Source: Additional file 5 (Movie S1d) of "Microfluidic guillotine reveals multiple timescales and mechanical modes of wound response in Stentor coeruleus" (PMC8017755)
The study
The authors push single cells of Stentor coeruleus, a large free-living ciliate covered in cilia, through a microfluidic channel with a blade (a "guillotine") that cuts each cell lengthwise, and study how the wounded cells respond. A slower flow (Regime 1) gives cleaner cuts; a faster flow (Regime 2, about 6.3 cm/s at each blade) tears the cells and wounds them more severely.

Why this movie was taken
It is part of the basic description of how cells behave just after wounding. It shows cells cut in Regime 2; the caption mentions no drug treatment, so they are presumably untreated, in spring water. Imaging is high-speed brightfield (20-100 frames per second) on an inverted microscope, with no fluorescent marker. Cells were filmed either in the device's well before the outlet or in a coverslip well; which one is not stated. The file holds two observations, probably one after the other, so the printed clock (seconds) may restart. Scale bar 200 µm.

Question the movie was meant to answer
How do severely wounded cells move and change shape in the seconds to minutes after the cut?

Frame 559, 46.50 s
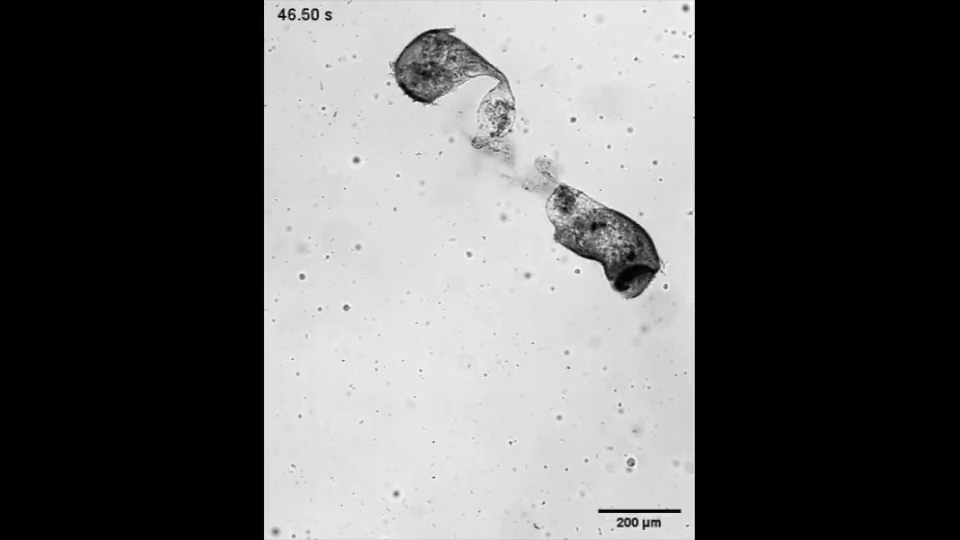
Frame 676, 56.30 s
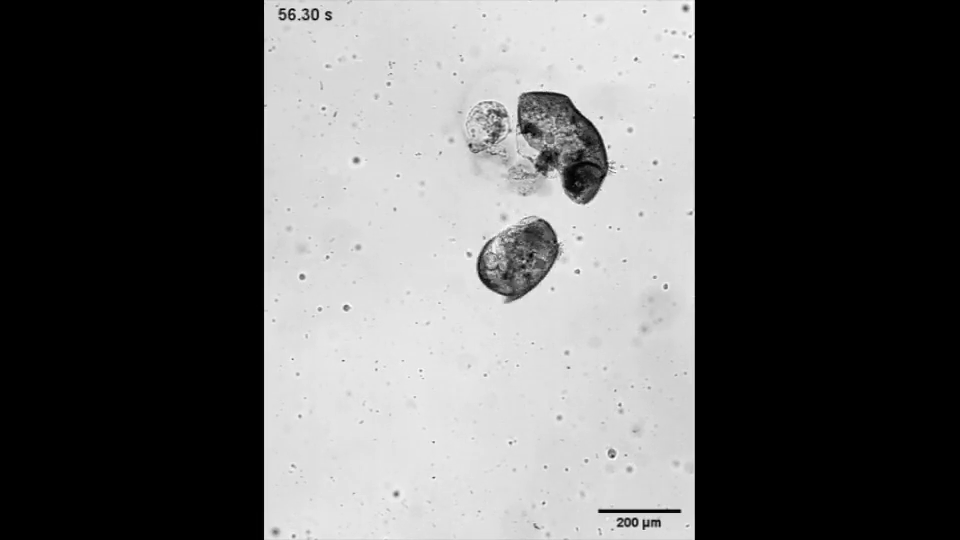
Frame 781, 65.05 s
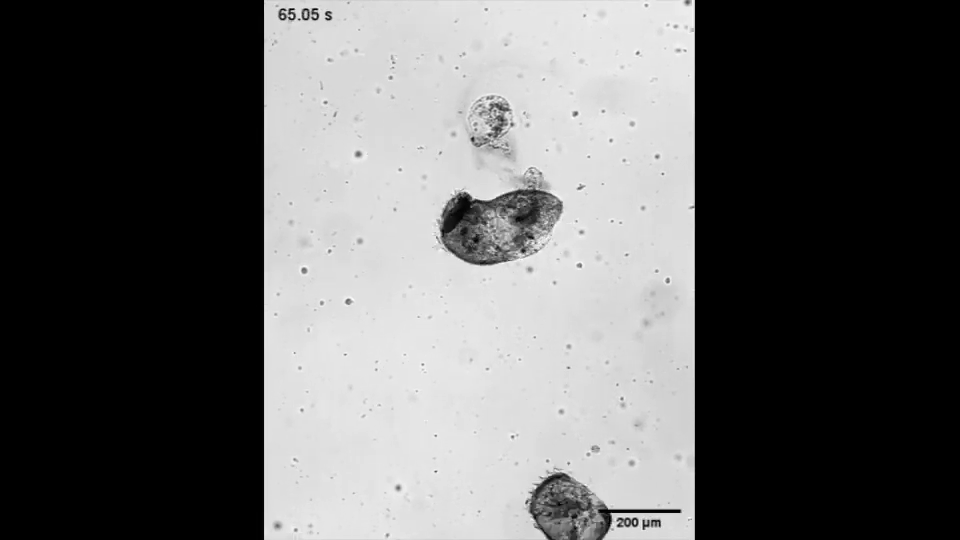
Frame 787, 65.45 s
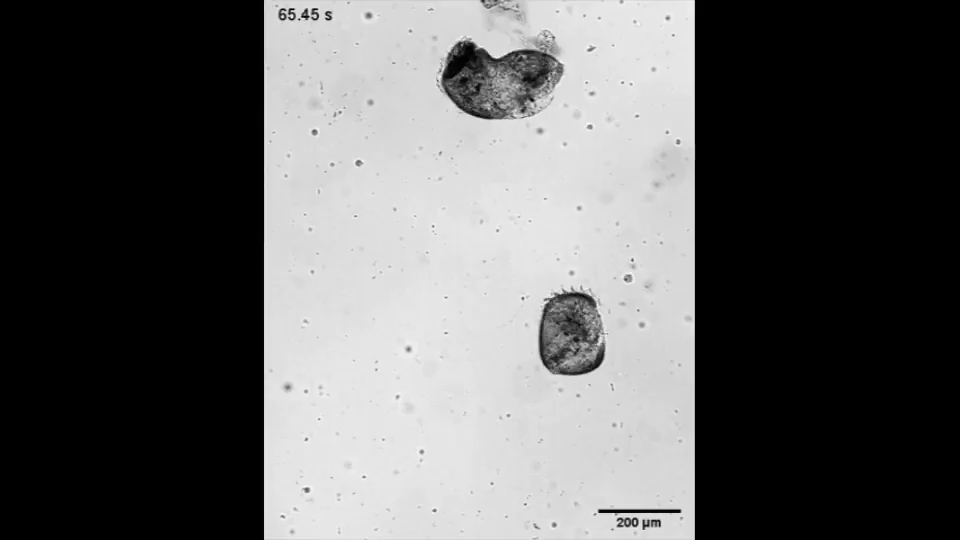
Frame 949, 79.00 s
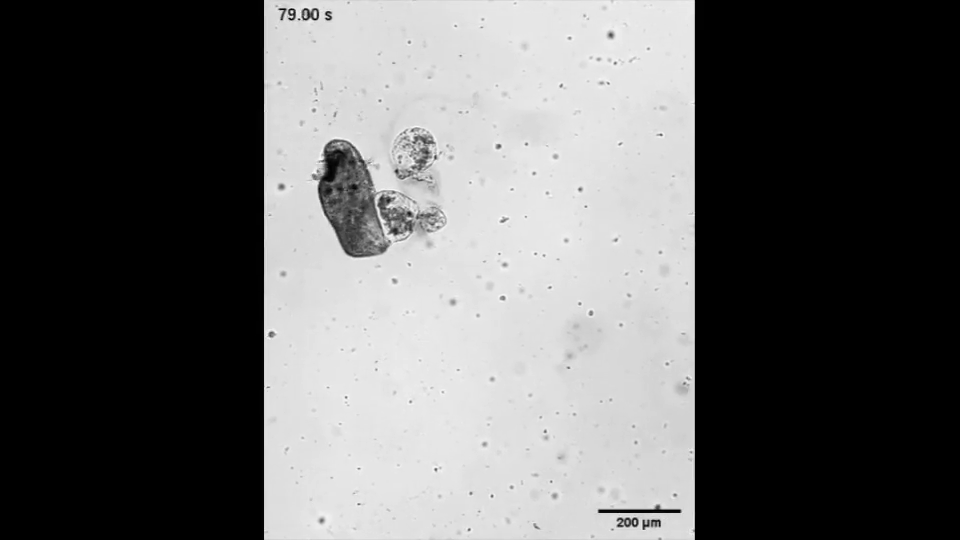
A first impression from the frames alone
Both fragments shed damaged cytoplasm by pulling against it while it is stuck down. Frames show: each extrusion holds nearly still while the ciliated body swings and pulls. The connection thins to a stalk or strand and parts (about 48.5-48.8 s in one fragment, about 103-104 s in the other), and both bodies then swim off. Inference: spilled cytoplasm sticks to the glass and lets ciliary thrust cut off the unsupported part, as an alternative to retrieving it. The same outcome about 55 s apart in two bodies makes this more than a single accident, but they shared one chamber and probably came from one cell. Pinching by the cortex or twisting could contribute.

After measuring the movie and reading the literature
Wounded Stentor pull free of stuck spilled cytoplasm
Two badly torn pieces of a giant ciliate each break away from spilled cytoplasm stuck to the chamber, an event the source paper already reports, names "pulling" and shows using one of these same two pieces.

First, what did not hold. The first reader implied that the neck thins because the body pulls. In the one fragment I could measure, most narrowing (about 60 to 29 µm) took place while the body came nearer to the foot, from 243 to 220 µm; the later lengthening to 281 µm thinned it only slightly before it snapped. Distance is not force, and the body was swinging, but pulling alone is not shown to make the neck. Whether cilia or adhesion are needed cannot be tested in this movie.

The observation itself is real: 2 of 2 fragments part from a held extrusion. In the first, particles are still and the foot shifts by less than 6 µm while the body swings. The link breaks at 48.5-48.8 s, and foot and bleb spring back by about 6 and 11 µm, so the link carried tension. In the second, the link is present at frame 1243 and absent at 1246, 103.6-103.9 s; its foot had crept 15-20 µm earlier, so "stuck" means held, not rigid. The body was also sweeping over the first fragment's discarded bleb. No stage movement or splice falls on either break. Both fragments lay in one chamber, so they are not independent.

Of three other movies opened, one repeats the outcome: Additional file 4, the twisting example. The retrieval and contraction movies do not.

The explanation is already the authors'. The caption calls the movie "Two observations of the pulling wound response in Regime 2", and Fig. 3c prints this same first fragment at 36-49 s. The text describes immobilised cytoplasm, swimming away, and a thin fibre that can fold back. Their experiments answer the first reader's questions. NiCl2 cut twisting/pulling from 18/31 to 6/29 Regime 2 cells and slowed it about threefold. On an oil interface without adhesion, 16 of 17 cells still detached, about three times more slowly, with similar survival. Cilia therefore matter most; sticking speeds the cut and is not required. The first reader's interpretation is partly supported.

I looked at Figs 1, 3, 4 and 5 and read the legend of Fig. S4; its picture could not be opened.

Verdict: a correct observation that is the named subject of the movie, of a figure and of the perturbation tests. What is left as new is a recoil and a neck-width course in one fragment, too little to raise its interest.

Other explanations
1) Pinching, draining or bending of the neck, with pull only finishing it. For: narrowing from 60 to 29 µm while the body approached, foot creeping away from the neck meanwhile. Against: final lengthening by about 60 µm and recoil at the break; straight-line distance is not force, and the body was swinging. About 40% as a contributor in fragment 1; about 5% as sole cause of both breaks. 2) Twisting. For: Additional file 4. Against: no repeated winding of the neck seen in fragment 1; caption says pulling. About 5%. 3) Stage move or splice. Against: particles still and no shift at either break. <1%. 4) Myoneme contraction. For: KI-treated cells used the mode less often. Against: its timescale is unchanged by KI (p=0.99). About 2%.

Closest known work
PMC8017755 (opened; the source) is the nearest: same event, same fragment, same explanation, and the cilia and adhesion tests the first reader proposed. Left as new: only the recoil size and the neck-width course in one fragment, which I did not find in the passages read. PMC8511388 (opened by keyword; Stentor regeneration review) cites this paper for wound healing; no account of shedding in the hits. PMC13525611 (opened by keyword; Stentor syntaxin and survival) likewise. PMC11018760 (abstract only; Stentor surgery device). Tetrahymena rotokinesis is known here only through the source's discussion; search did not return the original.

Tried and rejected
Test of whether thinning follows pulling in fragment 1: did not support it over the whole course. Neck width and recoil for fragment 2: not obtained, body overlap and low match scores. Tracking of the Additional file 4 mass: within about 2 px at most times from frame 129 but 4 px at frame 227 and earlier 11 px, with match scores often only 0.4-0.6, so its fixity is by eye. Frame-difference check for splices at the breaks: none there, one small jump at 1198-1204. Searches for cytofission and ciliary fission gave nothing relevant. Every third frame was available, so timing is good to 0.25 s.

